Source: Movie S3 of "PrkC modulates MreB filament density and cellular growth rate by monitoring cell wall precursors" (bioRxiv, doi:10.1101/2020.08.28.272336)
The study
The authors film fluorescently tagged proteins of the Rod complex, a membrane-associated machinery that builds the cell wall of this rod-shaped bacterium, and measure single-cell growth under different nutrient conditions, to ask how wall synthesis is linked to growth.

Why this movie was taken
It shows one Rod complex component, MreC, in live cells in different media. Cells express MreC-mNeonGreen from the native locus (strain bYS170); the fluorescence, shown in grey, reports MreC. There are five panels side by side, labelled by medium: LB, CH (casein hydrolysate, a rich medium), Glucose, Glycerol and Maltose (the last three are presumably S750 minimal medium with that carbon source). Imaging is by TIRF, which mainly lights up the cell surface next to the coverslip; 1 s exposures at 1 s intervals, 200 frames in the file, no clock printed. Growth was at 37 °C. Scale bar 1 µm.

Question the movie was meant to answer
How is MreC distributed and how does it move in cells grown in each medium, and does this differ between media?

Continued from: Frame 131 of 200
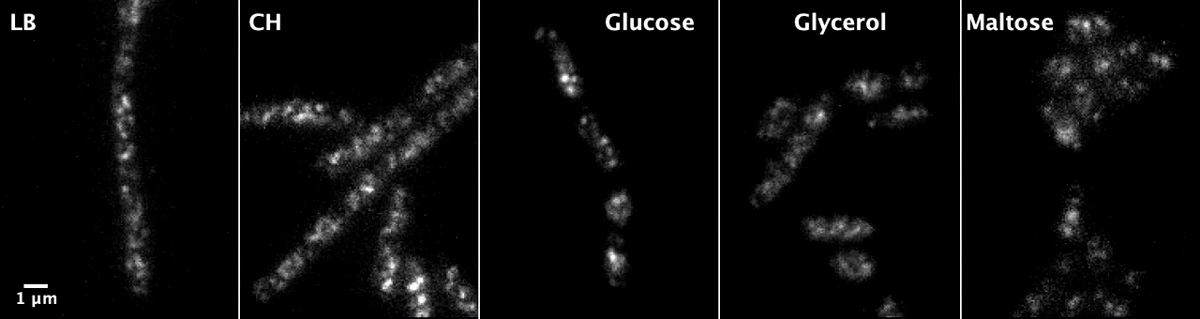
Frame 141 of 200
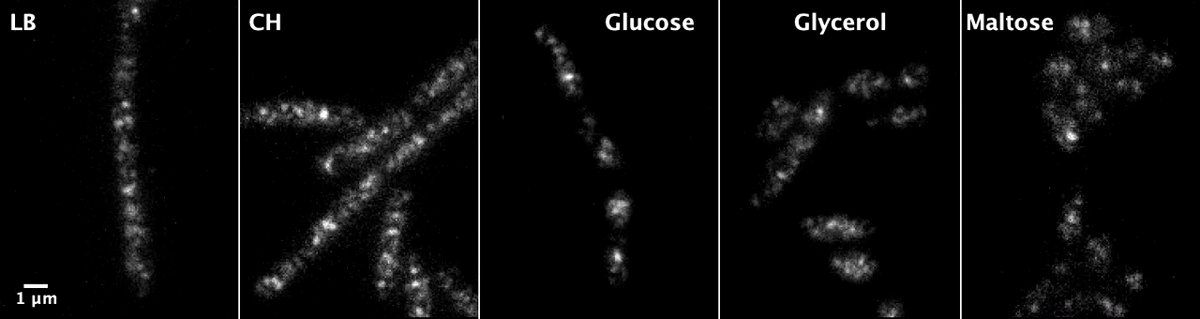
MreC complexes cross the cell's width in several media here, probably carried by wall synthesis. In the upper CH rod, three foci spaced along the cell each move 0.25 to 0.35 µm on one heading in about 10 s (25 to 35 nm/s), while another between them stays within 0.1 µm. In the short rod, a transverse bar sharpens as its centre drifts about 0.2 µm across in 10 s. Others hold: in the long rod, two foci assemble out of a diffuse patch within about 2 s, brighten, and stay within about 0.2 µm for 8 s, one gaining a close neighbour. The short bar seen earlier in that rod holds for about 3 s, then fades into a broader patch.

The upper rod's end focus dims within 2 s; signal then shifts about 0.4 µm toward the pole and curves round the tip. That axial path argues against circumferential glycan insertion and for regrouping.

In two glucose cells, the brightest focus drifts steadily across the width, about 0.17 µm in 10 s, with almost no axial shift, so these long-lived foci are slow travellers rather than stationary. An LB focus crosses about 0.4 µm (40 nm/s), and a dimmer glycerol focus about 0.3 µm in 10 s. A maltose focus emerges within seconds and persists nearly in place.

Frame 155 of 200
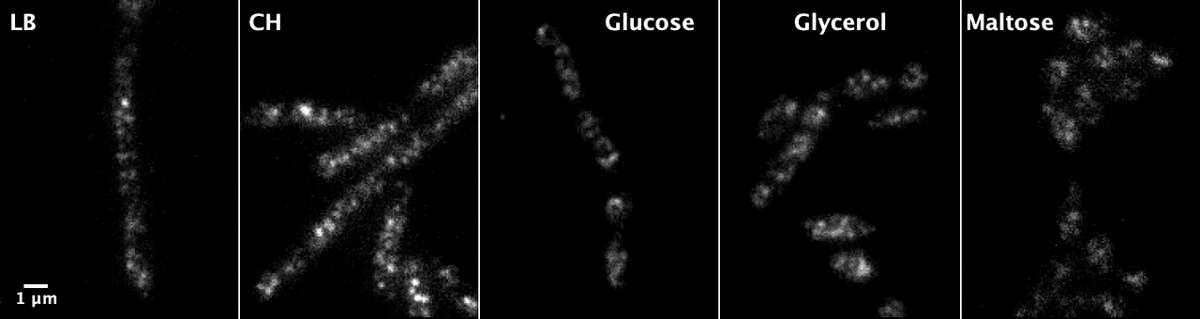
Wall synthesis is probably carrying one MreC complex around the leftmost CH rod. Its bright focus drifts across the width on one heading for about 9 s, covering some 0.2 µm (roughly 25 nm/s) with little axial movement, then dims near the edge, as if leaving the illuminated strip. A second focus, about 0.8 µm farther along, emerges by 5 s and stays within about 0.1 µm thereafter, so a shifting cell is unlikely, though the step is small.

In the upper rod, MreC gathers into a polar focus within about 2 s, stays nearly fixed, and disperses by 12 s, probably an idle cluster rather than elongating machinery. One long-rod focus likewise holds for about 9 s before its patch rearranges. The short rod's sharp bar dissolves by 7 s into several dimmer transverse spots, so that assembly was temporary.

The bright foci in two glucose cells do not simply fade: each drifts a further 0.25 to 0.3 µm across the width at close to 20 nm/s and dims near the sidewall. Each has now crossed almost the whole visible width on one heading, strong evidence for circumferential travel in this slower-growth medium. Maltose's bright foci fade over several seconds, while LB gains a focus that persists for about 7 s.

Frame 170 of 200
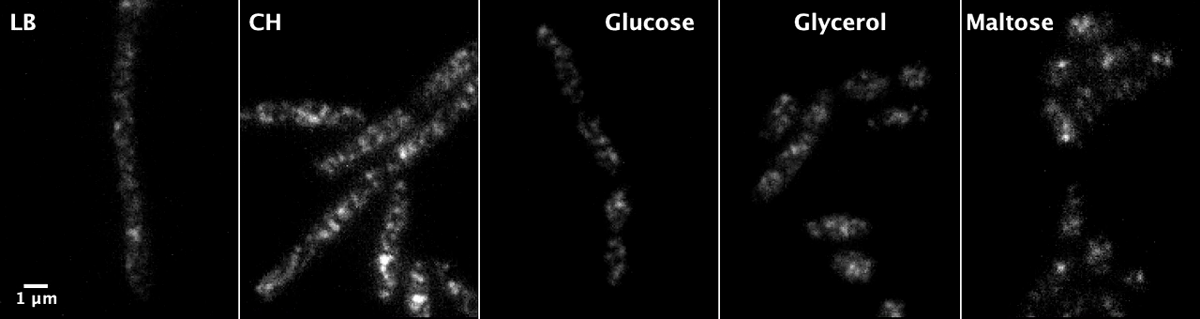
Two MreC complexes in the CH short rod are probably being driven around the cell in opposite directions by their own wall synthesis. Two foci near the lower end stay about 0.4 µm apart along the axis while one drifts nearly 0.3 µm across the width, at about 20 nm/s, and the other more slowly the opposite way. By 12 s they line up along the axis, and the pair has brightened. Opposite headings cannot come from rolling or drift. A focus nearer the other end also travels, about 0.3 µm across in 15 s (roughly 20 nm/s) with almost no axial shift, and fades near the far side. Arriving MreC could exaggerate the movement of the lower pair.

In the long rod, two neighbouring foci creep about 0.2 to 0.25 µm across in 15 s, slower than most runs here. The upper rod's end focus gathers by 8 s and is lost within the last 3 s.

In LB, the bright focus fades into haze as part of its signal slides about 0.3 µm toward one sidewall within 6 s, and another focus crosses about 0.3 µm in 12 s, so complexes still travel there, though bleaching has dimmed the cell. A maltose focus brightens in place, and glucose foci redistribute without a run as clear as the preceding ones.

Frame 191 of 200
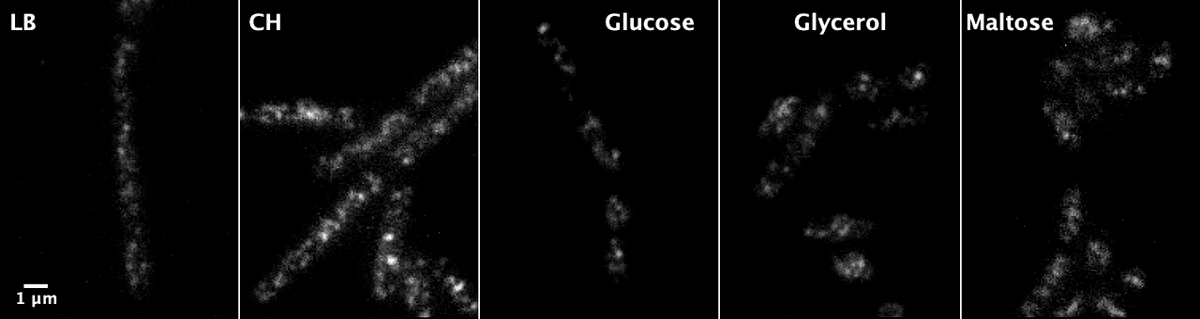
Wall synthesis is probably driving several MreC complexes around CH cells, and this is strong support for opposed runs. In the short rod, the paired foci near the lower end part toward opposite sides: the brighter moves about 0.35 µm across the width in 14 s, roughly 25 nm/s, with little axial shift, while its partner covers about 0.2 µm the other way in 6 s and dims near the edge. The brighter then stays near the sidewall for 7 s. Their opposite headings rule out simple drift or rolling. At one end of the long rod, another focus crosses about 0.5 µm at roughly 25 nm/s, then slows and spreads, and one nearer the free end does the same. Farther along, a transverse bar condenses into a focus that barely moves until it breaks up, so idle assemblies persist beside working ones.

In LB, one focus gathers and lasts, while two others each cross 0.4 to 0.6 µm of the width at 30 to 35 nm/s, on paths as straight as those in CH. One glycerol cell brightens as its elongated neighbour dims, and one glucose cell loses midcell signal; local MreC loss or changed coverslip contact could explain these. No comparable run stands out in glycerol or maltose.

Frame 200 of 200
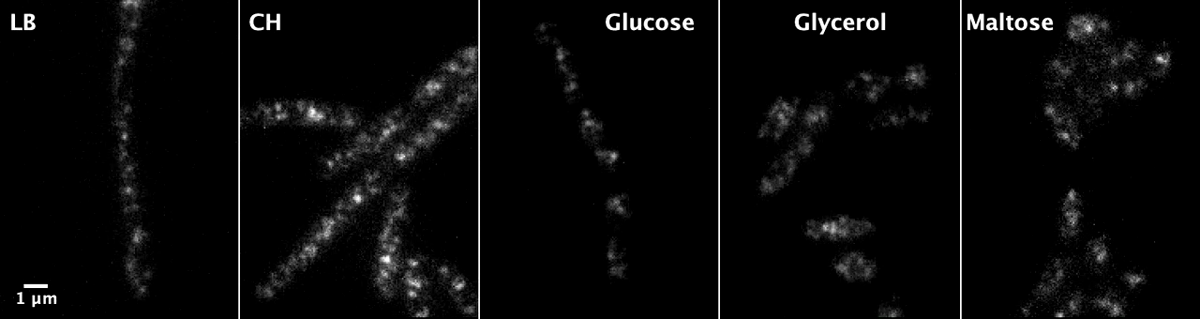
MreC complexes are still crossing the width in CH and LB as the movie ends, while others hold. In the cell just beyond the long rod, in the same line, a focus shifts about 0.25 µm, mostly across the width, over roughly 7 s (about 35 nm/s), then brightens and stays put for 2 to 3 s. That fits glycan insertion followed by a pause, though the step is short and MreC joining one side could mimic it. In the long rod, one focus moves about 0.25 µm across in 8 s (30 nm/s), ending as the brightest there, and another about 0.3 µm, while a third stays within about 0.1 µm until its patch rearranges. A focus in the leftmost rod crosses about 0.3 µm in 9 s. In the short rod, the bright focus that had reached the sidewall heads back across, either reversing or replaced by a new complex.

In LB, one focus crosses about 0.3 µm in 8 s while others hold within 0.1 µm. A maltose focus persists in place, and a glycerol focus flares only briefly. Every medium holds discrete, changing MreC assemblies, but in glycerol and maltose travel across the width remains hard to tell from local regrouping.

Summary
MreC is a membrane component of the Rod complex, which from other work travels around the cell's circumference as its enzymes insert glycan. MreC formed discrete, changing puncta over diffuse signal in every medium throughout the 199 s. Puncta turned over within seconds while cell outlines barely changed, so movement, assembly and loss at the surface explain this better than growth or new MreC. In CH, foci repeatedly crossed the width on one heading, mostly at 20 to 30 nm/s with little axial shift, and in both directions. Many bars and patches that looked stalled were places where such paths met, as in the short rod at about 22 to 47 s and 65 to 95 s. LB showed similar runs (21 to 37 s, 50 to 66 s, 81 to 93 s, 170 to 190 s), as did two glucose cells (126 to 152 s, about 20 nm/s). Foci that barely moved for 10 s or more occurred beside them, including in LB. Signal dimmed strongly in LB, glucose, glycerol and maltose but much less in CH, probably through bleaching that differed between panels.

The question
The movie answers this partly. MreC is punctate in all media, spread along LB and CH rods, with several foci per cell in glucose and glycerol, and fewer, broader foci in the small maltose cells. Runs of more than 0.3 µm across the width far outnumbered equally long runs along the axis in CH (173 against 27 in six rods) and LB (38 against 10), and less so in glucose (20 against 10). In glycerol (18 against 23) and maltose (7 against 10) there was no such excess. Per micrometre of cell, crossing runs fell from about 5.6 in CH and 3.3 in LB to 2 in glucose and 1 or less in glycerol and maltose. This points to fewer travelling complexes in poorer media. It is not proof: there is one field per medium, LB is crowded and narrow in view, and blur in tiny cells can hide runs; MreB in maltose cells in this study's companion movie does cross the width. Median speeds were about 26 nm/s in CH, 31 in LB and 19 in glucose, similar enough that number seems to vary more than speed, although one earlier study found MreB speed almost doubled between poor medium and LB (PMC5467245).

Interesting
First, neighbouring complexes moved in opposite directions in CH (frames 85 to 93, 170 to 191) and LB (117 to 127), so each seems to follow its own synthesis path. I am fairly confident, because opposite headings cannot come from rolling. Faster two-colour MreC and MreB tracking, with and without an inhibitor of glycan synthesis, would test what drives them.

Second, some foci turned back, as in the CH long rod (frames 76 to 93) and at the short rod's sidewall (180 to 200). Single MreB filaments move at about 41 nm/s, often reverse or pause, and are proposed to be pulled by opposed synthesis complexes (PMC11208587). A complex rounding the sidewall, or two complexes swapping places, could look the same here, so my confidence is low to moderate. Imaging cells end-on, so that the whole circumference is visible, while changing RodA levels would separate these.

Third, glycerol and maltose foci changed without a clear circumferential bias. Their MreC may spend more time outside working complexes, or short cells and blur may hide the travel. Single-molecule MreC tracking in maltose and after a shift to CH would tell whether the moving fraction rises.

